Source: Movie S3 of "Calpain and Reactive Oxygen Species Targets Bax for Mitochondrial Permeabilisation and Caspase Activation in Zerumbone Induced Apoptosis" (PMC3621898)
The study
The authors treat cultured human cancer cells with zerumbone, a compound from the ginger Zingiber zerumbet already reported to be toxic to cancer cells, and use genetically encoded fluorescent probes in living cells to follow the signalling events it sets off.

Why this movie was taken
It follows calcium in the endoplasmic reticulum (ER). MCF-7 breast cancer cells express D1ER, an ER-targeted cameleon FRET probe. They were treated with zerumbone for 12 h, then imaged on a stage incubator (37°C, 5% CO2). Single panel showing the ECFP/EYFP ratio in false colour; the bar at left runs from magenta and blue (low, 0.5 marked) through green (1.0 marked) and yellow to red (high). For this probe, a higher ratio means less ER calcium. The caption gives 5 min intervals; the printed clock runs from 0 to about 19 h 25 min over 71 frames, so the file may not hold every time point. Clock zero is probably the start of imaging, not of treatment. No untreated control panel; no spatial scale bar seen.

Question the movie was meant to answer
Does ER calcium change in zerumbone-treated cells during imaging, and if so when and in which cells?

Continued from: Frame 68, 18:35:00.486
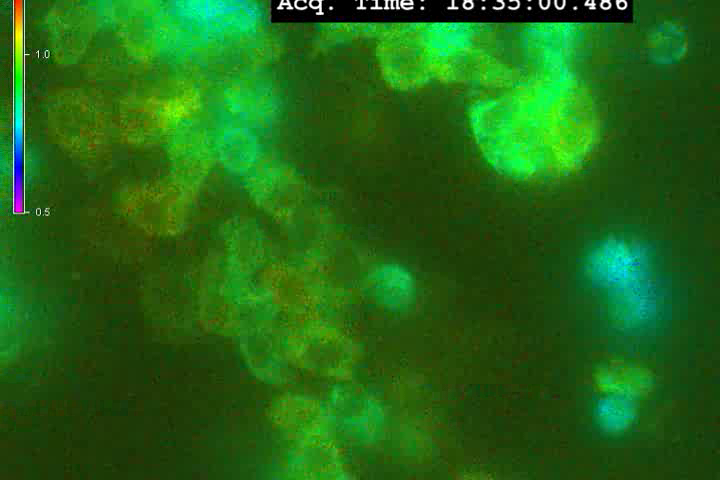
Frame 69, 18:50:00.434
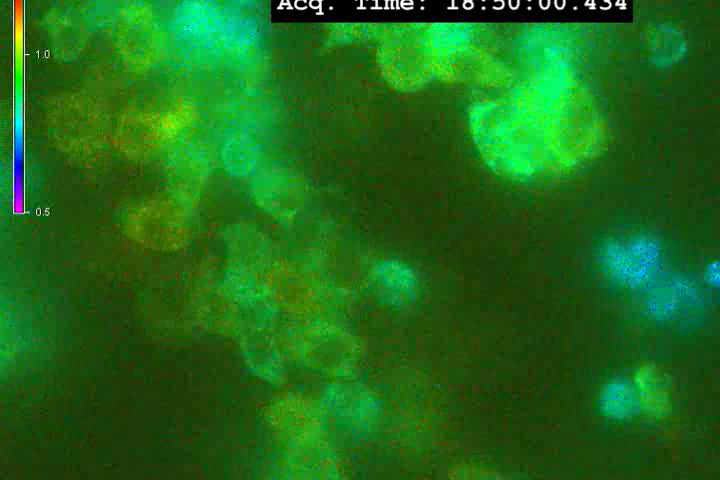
The loose cells stay near the cluster but are not firmly attached. The lower pair turns by roughly a quarter turn while its two bodies stay in contact, and the upper group shifts and spreads into separate lobes as another rounded body arrives beside it. Medium movement with weak tethering to the layer below probably explains this better than crawling, while cell-cell adhesion apparently still holds the pair together. The pair's members keep distinct ratios, near 0.83 and 0.9, so the difference belongs to the cells rather than their position. The upper group reads slightly lower, about 0.79 to 0.82, and the new arrival about 0.77, which could reflect retained ER calcium, although these cells are blurred.

The attached cells' rise at 18:35 has hardly reversed: the cluster's two sides still read about 0.88 and 0.94. That keeps shared calcium loss possible, but the raised background and softened outlines persist too, so a lasting focus or medium change remains a strong alternative.

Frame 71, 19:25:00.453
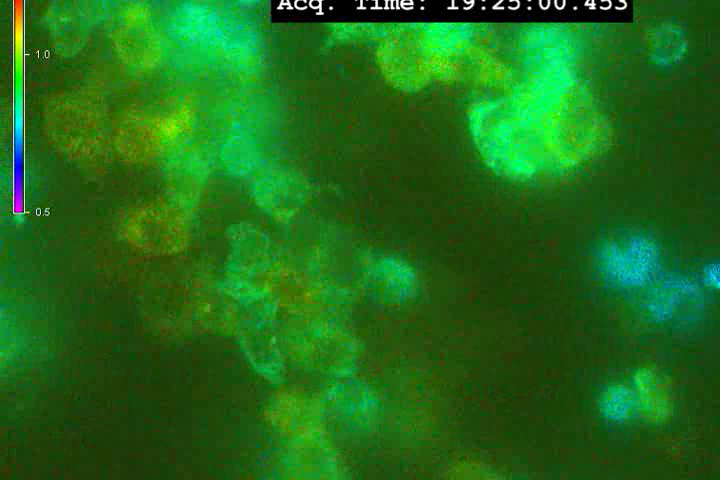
The attached cells end the movie with most of the higher ratio reached at 18:35. The cluster's two sides still read about 0.88 and 0.94, and the middle and left-hand cells of the main island about 0.94 to 0.98. The left-hand cells thus approach the background's own ratio of about 0.97 and say little about calcium; the island's upper end is lower, near 0.85 to 0.88. Outlines recover only slightly and the background stays bright, so a lasting focus or medium change still explains the shared step at least as well as a late calcium loss. The uneven, cell-by-cell losses that began around 11:00 remain the stronger evidence that pumps fall behind leak. The cluster's seam becomes clearer again as its outer-flank cell bulges slightly, so the two sides remain distinct and intact.

The loose cells have settled: both groups hardly move over 35 minutes, probably resting on the substrate or weakly attached. The pair's members still differ, near 0.84 and 0.89, and the upper group stays at about 0.79 to 0.83, suggesting that several detached cells retain some ER calcium. Without an untreated control, neither depletion nor detachment can be assigned to zerumbone.

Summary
The ER of each MCF-7 cell holds calcium by balancing SERCA pumping against leak. D1ER reports this store: as lumenal calcium falls, FRET falls and the ECFP/EYFP ratio rises. For roughly the first 11 h of imaging, most attached cells held their stores. The tapered cluster stayed between 0.69 and 0.74 while it extended and withdrew protrusions; a shared step at 2:10 came with a loss of focus and only partly reversed. The cluster then lost calcium, from about 0.74 at 10:50 to 0.79 at 11:20. One side reached 0.87 by 13:35, while the other stayed near 0.82 until about 16:00 and reached 0.88 by 17:45. The cluster contracted into a rounded mass over the same period. Middle cells of the main island rose from about 12:45, some from 0.85 to 0.93, and the small upper group clearly rose mainly after 16:00. Attached cells stepped up together at 18:35, as loose cells drifted in and focus and background changed, and stayed high at 19:25. Leak probably outran pumping in individual cells.

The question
This movie answers the question partly. ER calcium appears to fall during imaging, late and unevenly. The clearest case is the cluster: it is near 0.7 at 0:00, 4:25 and 7:45, rises quickly after 10:50, and reads 0.83 to 0.86 at 16:05, while the bright cell of the small upper group moves only from 0.74 to 0.77. That contrast argues against one field-wide artefact. By 19:25 most attached cells read high, but the shared step at 18:35 could be largely a focus or medium change. A few cells moved the other way, notably the isolated rounded cell, from about 0.9 to 0.85 by 12:10, after which it held until 18:20. The probe was not calibrated in the movie, so a ratio near 0.9 cannot be called empty. Without an untreated control, neither the loss nor its timing can be assigned to zerumbone rather than to long imaging, bleaching or acidification.

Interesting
1. Touching cells in the cluster lose calcium hours apart across a sharp boundary. Each store may fail when its own pump or antioxidant capacity runs out. I am fairly confident of the staggering, not of the cause. Test: a cell-by-cell record of D1ER with a redox probe, calibrated at the end with ionomycin and calcium.

2. The cluster rounds up as its ratio climbs, whereas earlier retractions came with low ratios. Depletion might raise cytosolic calcium and actomyosin tension, or both might reflect injury. I have low confidence in any causal order. Test: image cytosolic calcium alongside D1ER, deplete with thapsigargin, and inhibit myosin with blebbistatin.

3. Most loose cells arriving at 18:35 read only about 0.77 to 0.83, below many attached cells. Detachment may not require an empty ER, but these cells probably came from outside the field and so escaped hours of illumination. Their low ratio could therefore mean less bleaching in them, or phototoxic loss in the attached cells. My confidence is low. Test: compare attached cells in unilluminated fields with untreated controls, and stain the loose cells with annexin V.

